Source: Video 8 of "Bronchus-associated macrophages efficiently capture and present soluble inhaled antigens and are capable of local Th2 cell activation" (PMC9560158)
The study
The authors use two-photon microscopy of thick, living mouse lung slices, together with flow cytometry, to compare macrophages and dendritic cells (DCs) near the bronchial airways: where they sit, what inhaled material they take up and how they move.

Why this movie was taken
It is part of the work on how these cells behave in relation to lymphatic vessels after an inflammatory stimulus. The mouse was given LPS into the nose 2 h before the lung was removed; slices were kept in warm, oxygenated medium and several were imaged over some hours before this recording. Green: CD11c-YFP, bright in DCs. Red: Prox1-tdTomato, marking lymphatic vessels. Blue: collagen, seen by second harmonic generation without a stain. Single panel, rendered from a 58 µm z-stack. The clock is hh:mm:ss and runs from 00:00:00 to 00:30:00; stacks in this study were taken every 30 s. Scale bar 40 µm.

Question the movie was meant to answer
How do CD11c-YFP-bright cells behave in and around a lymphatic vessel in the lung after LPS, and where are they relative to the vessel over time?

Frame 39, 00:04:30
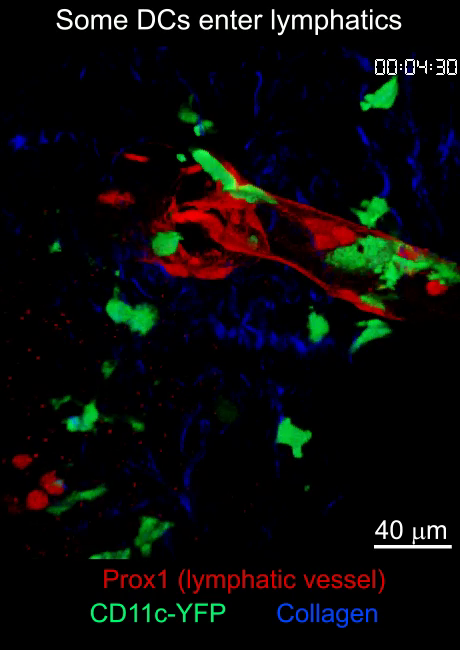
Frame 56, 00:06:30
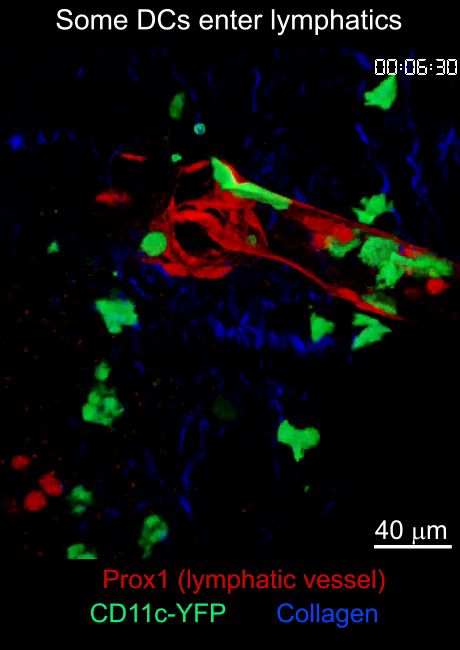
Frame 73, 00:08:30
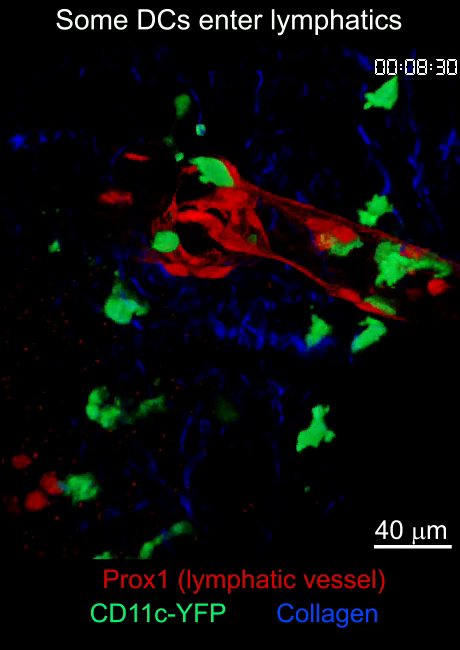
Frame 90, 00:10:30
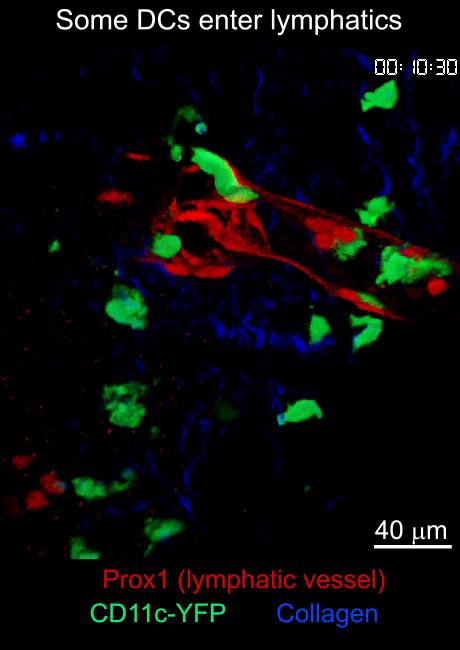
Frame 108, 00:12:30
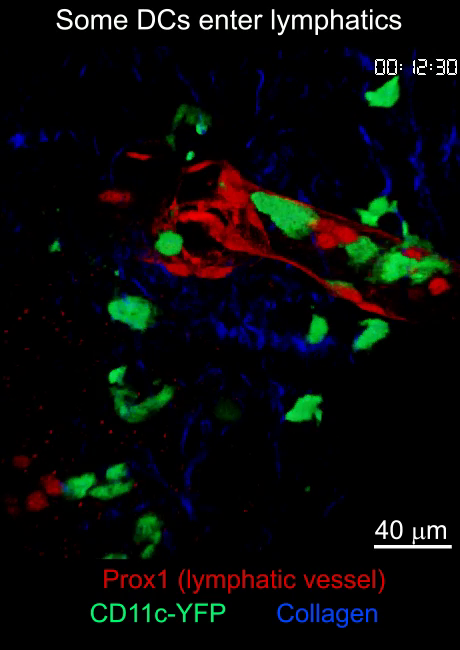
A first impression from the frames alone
Two DCs use the same bend as a way into the trunk, about 16 minutes apart. Seen: the first DC narrows at this bend twice and passes it by about 00:12:00. A second, dim DC that had wandered outside the broad end goes under the arch from about 00:26:00 and lies in the trunk by 00:30:00. No other part of the wall visibly admits a whole cell. Known: DCs use preformed gaps in lymphatic endothelium, and DC contact can trigger local CCL21 release. Inference: this is a reusable portal, or the first cell conditioned it for the second. Two cells are few, and a projected ridge or fold could also shape them.

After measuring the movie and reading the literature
Two immune cells enter lymphatic at one bend
In one living mouse lung slice, two dendritic cells moved one after the other, about 15-17 minutes apart, along the same bend into a lymphatic vessel; the film cannot show whether they used the same hole or whether the first cell helped the second.

Whether the two cells share one gap, and whether the first helped the second, cannot be tested here: the film is a rendered 58 µm stack without planes or markers of junctions, and there is one vessel and one follower. What can be said is narrower.

After LPS, dendritic cells (DCs) leave the lung through lymphatics. The authors' caption points out one entering DC. Two are visible, and 2 of 2 passages follow the same projected bend. The film has 61 time points and little drift. The bright first DC pushes past from 3 min, has a 4-5 µm waist at 5.5-6 min, withdraws completely by 8-8.5 min, and clears the bend at 11.5-12 min. Its successful pass has hardly any waist, against the first reader's repeated narrowing. A dim DC, nearby throughout, is in the ridge region from 26.5 to 29 min and in the trunk by 29.5-30 min, about 15-17 min later. About five neighbours did not enter.

The first DC hides the red ridge while the second appears orange under it. I suspected opposite sides of a sheet, but a control shows red falls with green brightness generally; at equal brightness the second cell reduces red at least as much. Depth remains unknown. A faint Prox1-positive arc and an inconsistent red rim around the 'outside' cell mean the bend may be a narrowing within a thin-walled vessel rather than a hole.

The simplest account is a passage already open to DCs: the first cell went in, out and in again with no predecessor in view. Entry through flaps is established, DCs favour multicellular junctions, and priming for followers is described for neutrophils. Conditioning has only the order of events in its favour.

A bead about 4 µm across is joined to the first DC's rear at 11.5 min, separate at 12 min, rests about 5 min, creeps about 18 µm inward and meets the second cell's front in projection. A shed tail piece is an inference.

I found no mention of second entry or bead in the text read; Fig 8H is another field, and the supplements hold only reagents and settings. Video 9, with macrophages, shows no entry in 16 sampled frames but is no replicate. Other entry points cannot be excluded: cells already in the trunk came from somewhere, and a thin process crosses the upper wall. I rate this a real, modest, single example of a known kind.

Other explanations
1. Fold, valve-like ridge or narrowing inside a thin-walled continuation of the vessel, not a wall hole (about 25%, overlaps the best reading). For: faint Prox1+ arc left of the bend; red rim on the outer side of cell 1 while 'outside' (p90 often 35-100, late value 1-32; free control cells 11-18). Against: rim only 13-24 at 1.0-2.5 min; may be edge blending.
2. Cells pass on different z-sides, route shared only in projection (about 15%, lowered). For: no z-planes. Against: the main visual clue, cell 1 hiding the red and cell 2 not, is explained by brightness.
3. First DC conditioned the site for the second (about 10%). For: order of events, bead left behind. Against: one follower; cell 1 used the site twice by itself; no readout of chemokine or junction.
4. Mouth opened by slicing (about 10-15%). For: vibratome slice, ragged broad end. Against: curved Prox1+ arch and bar look like endothelium; not decisive.
5. Drift, focus or spliced frames (<3%): drift small, repeats regular.

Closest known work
Nearest: PMC11294460 (opened in passages; EMBO J 2024). DCs prefer lymphatic multicellular junctions in culture and skin explants (48.5% at them), guided by CCR7/CCL21; its introduction says traces left by leukocytes may mark an entry point for following neutrophils. Same: preferred DC entry sites. Differs: skin and culture, junctions resolved, no counted re-use by successive DCs in passages read. Left as new here: one lung example of two successive DCs on one projected route, with a remnant between them.
PMC10407253 (opened in passages): first neutrophils prime sites for a second wave. Differs: neutrophils, cultured endothelium.
PMC8161367 (opened in passages): review of entry through flaps. No successive pair.
PMC11837973 (opened in passages): intravital lung lymphatics, DCs after LPS. No entry-site re-use in passages read.
PMC6440485 (opened in passages): DCs within skin capillaries.
PMC2806476 (Pflicke and Sixt 2009, preformed portals): not available, cited through PMC8161367. Vaahtomeri 2017 (local CCL21 release): not found, background only.

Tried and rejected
First ridge ROI picked the small arch bar; redone in a check. Depth order from colour blending: rejected after the brightness control. Cell 2 track after 26.5 min jumped to a static bead near (190,156) and its areas merge with nearby objects; only zone counts in a check are used. Two rim controls (rightout, lowmid) joined the vessel or fell on other objects and were discarded. The vessel mask in a check covered only part of the trunk, so the neighbour count is approximate. No other whole-cell crossing was seen in the trunk sheet for 14-30 min, but a thin green rod crosses the upper wall at 19.5-23.5 and 28.5-30 min, so other contact points exist; the trunk already held cells at frame 1 whose entry is unknown. Random-entry test not attempted: two events, site chosen afterwards.

